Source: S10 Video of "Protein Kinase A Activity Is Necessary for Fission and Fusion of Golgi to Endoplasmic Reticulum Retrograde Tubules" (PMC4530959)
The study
In cultured NRK cells (rat kidney fibroblasts), the authors use brefeldin A (BFA), a drug that drives Golgi proteins towards the ER through membrane tubules, together with protein kinase A (PKA) inhibitors, and test whether PKA activity matters for this tubular transport.

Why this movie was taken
It is part of an inhibitor wash-out and re-addition experiment. A live cell expressing GFP-GRASP55 (a medial-Golgi matrix protein; bright = GFP signal) was held at 37°C and treated with 5 µg/ml BFA plus 30 µM of the PKA inhibitor H-89 for 60 min. H-89 was then washed out for 2 min and re-added at 30 µM, with BFA present throughout. Single greyscale fluorescence panel, 60x objective. The printed clock gives min:s since treatment began, from 62:00 to 76:05; 170 frames, so about 5 s apart (calculated). Scale bar 5 µm. The label reads "H-89 re-addition".

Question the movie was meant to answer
How do GFP-GRASP55-labelled structures behave over time, in shape, position and persistence, once H-89 is back?

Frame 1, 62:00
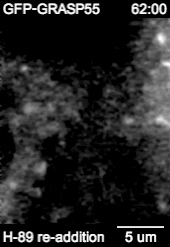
The Golgi is a stack of cisternae whose identity depends on balanced traffic with the ER. GRASP55 sits on the cytoplasmic face of medial cisternae, held by its myristoyl anchor and a golgin partner, and can tether facing membranes (PMC4726779), so GFP-GRASP55 reports where medial-Golgi matrix is. In other work, BFA blocks activation of the ARF1 GTPase, COPI coats fall off, and Golgi membranes extend tubules along microtubules that fuse with the ER. In companion recordings, BFA alone collapses the GRASP55-labelled Golgi by about 9 min, whereas with H-89 a bright Golgi and its tubules persist. The experiment asks whether tubular transport needs PKA: a 2 min wash-out should partly relieve the H-89 block, and re-addition tests whether restoring it stops or reverses what began. H-89 also hits other kinases, so an effect would not prove PKA's role alone.

At 62:00, as the inhibitor returns, this 18 µm-wide field shows only part of a cell. The matrix protein forms a patchy haze with a few spots barely brighter than it, probably cytosolic, ER-associated or out-of-focus GFP-GRASP55. A much brighter area with compact spots runs along the opposite margin; whether it belongs to the main Golgi is unknown, so the whole Golgi's state cannot be judged here. One faint thread a few micrometres long crosses the dim area between, too near background to call a tubule.

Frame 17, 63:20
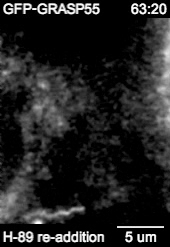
The medial-Golgi remnants are making or moving tubular membrane in the first 80 s after H-89 returns. This does not show that the block is incomplete, because in companion recordings tubules also extend and persist under continuous H-89. By 62:55 a GRASP55-positive tubule about 4 µm long lies along the upper margin of the labelled area; at 63:00 only one end remains, at the field border, so it most likely slid out of the field rather than fusing. At 63:05 a thinner one, about 5 µm, lies beside a rounded body lower in the cell. A wavy, beaded tubule of about 4 µm crosses the haze at 63:10 and is gone 5 s later. By 63:20 a brighter, wavy tubule of about 6 µm reaches into the dim area, either the lower one swung round or a new one, with a bright body at its edge.

Such thin, fast-changing shapes probably reflect motors pulling membrane along microtubules; kinesin-1 has been implicated in Golgi-to-ER traffic (PMC4021352). H-89 must re-enter the cell, and PKA substrates lose phosphate gradually, so a lag is plausible. The tubule lost at 63:15 could have moved, fused with the ER or left focus. The faint thread at 62:00 did not persist and may have been noise.

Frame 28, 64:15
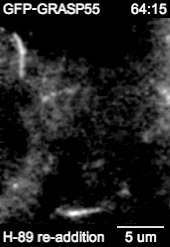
Two minutes after H-89 returned, medial-Golgi membrane is still motile and tubular, so the inhibitor has not stopped its movement. The lower tubule persists, apparently as the same one, but keeps remodelling. The bright GRASP55 body lies against it until 63:40, separates at 63:45 and has passed out of the field by 63:50, when a side branch of about 2 µm briefly projects. The tubule dims at 63:55, straightens, and by 64:15 is about 5 µm long and 2-3 µm from where it lay at 63:20. The body may have been attached or merely overlapping.

A second tubule enters the upper labelled area from 63:55, its front advancing about 0.2-0.3 µm/s on average, with a pause. By 64:15 both ends are visible, about 5 µm apart, with no body at either, so the whole tubule seems to travel rather than grow from a fixed base. That speed fits microtubule motors, but with microtubule polarity unseen, dynein is as possible as kinesin. Neither tubule has visibly emptied into the ER; persistence could mean fusion is slow or impaired.

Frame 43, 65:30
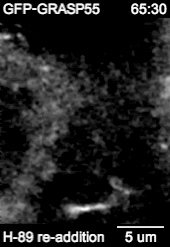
Medial-Golgi tubules keep moving and bending three and a half minutes after H-89 returned, yet neither visibly empties into the ER. The upper tubule stops advancing and curls into a hook by 64:30. It is kinked and about 3 µm long at 64:50, then uncoils to about 4-5 µm at 65:05. By 65:20 it is leaving the field on the side it entered, still bright, so it moved away rather than dissolving. This reversal suggests opposing motors, kinesin and dynein, acting on one membrane, so my either-or choice was probably too simple. The bends could be buckling between motor attachments or tracks along curved microtubules.

The lower tubule barely travels and stays about 4-5 µm long. The GRASP55 body near its end stretches at 64:40, rounds up by 65:05 and curls into a loop by 65:30, with a faint link that may be a membrane bridge or chance overlap. Continued motility without visible absorption fits slow or impaired fusion with the ER, but BFA-resistant matrix remnants could behave the same way.

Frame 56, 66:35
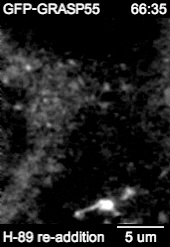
The surviving lower tubule is gathering its medial-Golgi membrane into a compact body, the first hint of tubular form being lost since H-89 returned. At 65:40 GRASP55 splits into two beads joined by a thin neck. By 66:15 most sits in one body at one end, trailing a thin, wavy tail, and by 66:35 the body is about 1.5 µm wide with a straight tail of about 3 µm. Membrane probably flows toward a wider, lower-curvature reservoir as motor pull weakens along part of the tubule, while the straight tail suggests some tension remains. Renewed kinase inhibition could cause this, but so could ordinary remodelling, fusion with another remnant or a focus shift. The signal concentrates rather than fading, so nothing indicates absorption into the ER.

The looped body draws into a comet shape and moves about 1.3 µm between 65:40 and 65:50, clear of the tubule, so the earlier link was overlap or a bridge that broke. It is lost by 66:00, but from 66:10 a GRASP55 bead sits beside the compact body, either the same membrane returned or another. Tubules still form elsewhere: a curved one of 3-4 µm crosses the haze at 66:20 for a single frame. The upper tubule lingers at the field edge until about 66:00.

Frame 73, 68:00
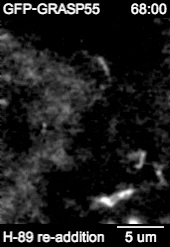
Medial-Golgi remnants are still being transported as tubules six minutes after H-89 returned, and the compaction I described at 66:35 proved reversible. The lower GRASP55 body stays compact until about 67:25 with the bead beside it; from 67:35 the two look continuous, as a tubule about 4 µm long, kinked at 68:00. Membrane was probably drawn out by motors, perhaps with fusion of the neighbour, though overlap could look similar. Motor pull was therefore not lost for good.

A new tubule enters the field at 67:00 on the side where the earlier upper one left, and is about 4 µm long by 67:05. It moves about 0.3 µm/s, then some 7 µm in 10 s, rounding the labelled area. If it is the one above the lower remnant by 67:45, it then stalls, hooked and shorter, at 68:00. A shorter second tubule follows part of its route, suggesting a shared microtubule track. Shortening could be folding or retraction. The haze does not brighten, but this is a weak test: one tubule's signal spread over it would add only a few per cent.

The bright area along the opposite margin, dimming since 62:00, has almost gone while the haze has lost far less. Bleaching cannot explain that; the material probably moved out of the field or focus.

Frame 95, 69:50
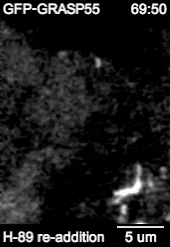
Medial-Golgi remnants are meeting each other rather than visibly entering the ER almost eight minutes after H-89 returned. The hooked tubule straightens at 68:05 and reverses, moving some 4 µm back from the lower remnant by 68:15, where it compacts and barely moves until 68:45. It then spreads, thins to about 4 µm by 68:55 and returns, apparently as the same tubule, to reach the lower remnant at 69:00. A round trip suggests opposing motors, or a change of track. Meanwhile the lower GRASP55 tubule stretches to about 5-6 µm at 68:20, shortens, then by 68:55 separates into two strands in a fork.

By 69:10 the arrival is a bright body with a wavy tail beside an arched, hooked strand. They look continuous by 69:20, later with short side branches, and by 69:50 form one bright, L-shaped tubule with arms of about 3 µm. Motors probably bring these membranes together where microtubules cross. GRASP55 can tether membranes by pairing across them (PMC4726779), so tethering followed by fusion is plausible, although overlap could mimic either. The surrounding haze does not brighten, so ER absorption remains unsupported, though bleaching could mask a small gain.

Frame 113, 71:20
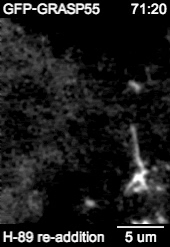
The medial-Golgi membrane is still being drawn out and reconfigured nine minutes after H-89 returned. The L-shaped GRASP55 structure draws in by 70:20 to two thick lobes joined at a neck, then at 70:35 resolves into a thin, bent tubule beside a separate bright body. The merging I inferred at 69:50 was therefore at least partly overlap, or reversible tethering. By 70:50 the body sits on the tubule again, and by 71:20 a straight tubule of about 5 µm rises from a branched base with short legs enclosing a small gap. Such branching suggests motors pulling one membrane along several microtubules, though crossed tubules would look alike. The thick lobes probably supplied membrane for these arms.

Near the upper margin, a small body travels about 3 µm in 15 s, slows, then stalls from 70:35, perhaps as its motors detach or oppose each other. The haze does not brighten, so ER absorption remains unsupported.

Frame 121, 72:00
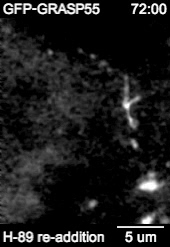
The medial-Golgi membrane divides and a long tubule leaves, so motor-driven transport remains vigorous ten minutes after H-89 returned. The branched base I described at 71:20 separates by 71:35 into a tubule with a swollen rear and a bright rod of 3-4 µm. This may be scission under opposing pulls, or overlapping remnants parting. The tubule's front advances about 4 µm in 20 s, reaching the stalled upper body by 71:40. They look continuous at 71:45, when the whole is nearly 9 µm long, so tethering or fusion is possible.

The swollen rear then appears to pinch off: at 71:50 only a thin, faint stretch lies ahead of it, and by 71:55 it stays behind as a separate bead while the tubule's new end has drawn several micrometres forward. This looks like scission, though a connection too thin to see could remain. The bead follows along the same path by 72:00, suggesting a shared microtubule. The tubule shortens and kinks by 71:55, probably because its rear catches up with a slowed front. By 72:00 GRASP55 brightens at a branch point, perhaps where membrane gathers. The rod left behind compacts to about 2 µm. The haze still does not brighten, so ER absorption remains unsupported.

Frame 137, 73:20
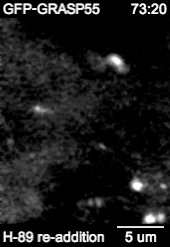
The medial-Golgi membrane divides its traffic and then slows, so eleven minutes after H-89 returned the remnants are again drawing into compact bodies. The trailing bead catches up with the branched tubule by 72:05, while a side arm lengthens to about 3 µm by 72:10, still joined to the base. At 72:15 a gap separates the arm, now a GRASP55 tubule of about 2 µm, from a T-shaped base. Opposing pulls along crossing microtubules probably severed it, although crossed membranes parting could look similar. The small tubule travels inward about 4 µm by 72:40, at 0.15-0.2 µm/s, then curls into a hook and mostly stalls, probably because its leading motors detach or meet opposition.

The main tubule loses its branches and forms a single arc of about 5 µm by 72:25, then moves toward the upper margin and shortens steadily to a bright, thick body of about 2 µm by 73:20. The rod left behind also rounds up. Membrane tension probably relaxes as motor pull falls, although defocus contributes some breadth. A faint patch beside the upper body could be dispersing GRASP55 or out-of-focus membrane. Earlier compaction reversed, and a tubule also shrinks to a compact body in the companion H-89 withdrawal recording, so this need not be H-89 taking hold.

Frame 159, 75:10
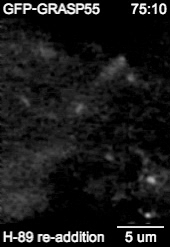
The medial-Golgi membrane in the upper tubule disperses, the first plausible sign of its emptying since H-89 returned. The lower body that I described rounding up stretches again: by 73:40 most of its GRASP55 has left as a short, bright tubule, leaving dim remnants. By 73:55 it is thin, about 4 µm long, and travels toward the upper body at 0.15-0.2 µm/s, probably on motors. Remnants also divide and meet elsewhere: at 74:00 a bead parts from the front of the small inward tubule and leaves the field, while another bead, moving inward since 73:20, reaches its rear by 74:15-74:20.

The upper body spreads out a tail, and by 74:30 it and the arriving tubule look continuous in one arc, through tethering, fusion or overlap. The arc becomes a diffuse patch by 74:50 and is faint, beside a small bead, at 75:10; its signal above the local haze has then roughly halved. In other BFA work, Golgi membrane empties rapidly after fusing with the ER, so late absorption is possible despite H-89. However, from 74:40 the lower remnants drop abruptly too, the haze loses fine detail, and the dark gap within the cell fills with weak signal. A focus shift could explain much of this, so fusion remains unproven.

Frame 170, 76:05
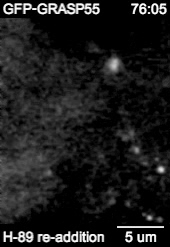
Part of the medial-Golgi membrane in the upper remnant gathers back into a compact body, so the dispersal I read at 75:10 was not complete emptying. Its diffuse GRASP55 tail draws in between 75:20 and 75:30, leaving a bright body of about 1 µm that stays almost in place to 76:05. This body is sharp again yet holds only about two-fifths of the arc's signal at 74:30, so some labelled membrane left, through another plane, as beads such as the one nearby, or into the ER; the movie cannot say which. What stayed probably relaxed into a body as motor pull weakened.

Transport continues elsewhere: a small bead, if it is the same one, moves inward about 3 µm in 10 s, slows, and nearly stops by 75:45. The hooked tubule and a nearby short body are lost by 75:40. The haze strengthens by about a third at 76:00, but the upper body brightens too, so focus or illumination is likelier than ER absorption. A cloud of signal fills one frame at 75:45 and is gone 5 s later, too brief for release into the ER and probably out-of-focus material.

Fourteen minutes after H-89 returned, remnants persist as compact bodies and puncta, without an evident long tubule. Renewed inhibition fits, but earlier compactions reversed.

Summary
The medial Golgi keeps its identity through balanced exchange with the ER. In other work, BFA removes COPI coats, and membrane is then drawn into tubules along microtubules and fuses with the ER. Here GFP-GRASP55 shows, in one small cell region, a haze with weak spots at 62:00; the main Golgi is not identifiable, and a bright area at the margin fades by 68:00. Tubules of about 4-6 µm were present from 62:55, a minute after H-89 returned. They travelled, hooked and reversed (63:55-65:30), probably under opposing motors, and shifted between compact and extended forms (compact at 66:35, extended by 67:35). One tubule entered at 67:00, approached the lower remnant, drew back, and returned to meet it at 69:00. Together they looked like one L-shaped tubule at 69:50, partly by overlap, since they resolved apart by 70:35. A tubule left the lower remnant from 71:35, reached nearly 9 µm at 71:45, then apparently shed its rear (71:55) and a side arm (72:15). It shortened into a thick body by 73:20. Another tubule extended by 73:55, and the joined arc became diffuse by 74:50; a compact body with about two-fifths of its signal was back by 75:30. At 76:05 the remnants were compact bodies and puncta.

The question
Partly. GRASP55-labelled tubules stay mobile for at least 12 minutes after H-89 returns: they bend, branch, join or overlap, divide, and shorten into compact bodies (65:30, 69:50, 72:15, 73:55). Individual tubules often persist for minutes, and none demonstrably empties into the ER. Persistence is the better evidence, because one tubule's signal spread over the haze would add only a few per cent. The arc's loss of signal after 74:35 leaves partial absorption possible, though a focus shift occurs then. Motility does not require relief from H-89: companion recordings show tubules persisting for many minutes under continuous H-89, while BFA alone collapses the Golgi by about 9 min. That contrast fits impaired ER absorption. Compaction is no marker of renewed inhibition, because it reversed here and also occurs in the companion withdrawal recording. One cell region, focal drift, bleaching, no ER marker and no wash-out control matched to this cell prevent attributing any of this to H-89 or PKA.

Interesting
First, free-ended tubules translocate whole, sometimes reversing (63:55-65:20, 68:00-69:00). This suggests that kinesin and dynein share one detached membrane. I am fairly confident of the movement, but not of the motors. Imaging with labelled microtubules and plus-end markers, while inhibiting each motor, would test it.

Second, the same membrane apparently cycles between compact bodies and tubules (66:35 to 67:35, and 73:20 to 73:55). Motor pull may compete with membrane relaxation. Confidence is moderate, because defocus and changing partners could mimic it. Volumetric imaging with acute nocodazole would show whether microtubules are needed for extension.

Third, remnants meet, look continuous and separate (69:00-70:35), and tubules shed pieces (71:55, 72:15, 74:00). GRASP55 pairing may tether them reversibly, and scission may continue after H-89 returns. Confidence is moderate for the shedding and low for tethering or fusion, since overlap explains much of it. Photoactivating GRASP55 in one remnant, alongside a Golgi membrane-protein marker, would test membrane exchange and scission, and a tethering-deficient GRASP55 in cells lacking the endogenous protein would test tethering.

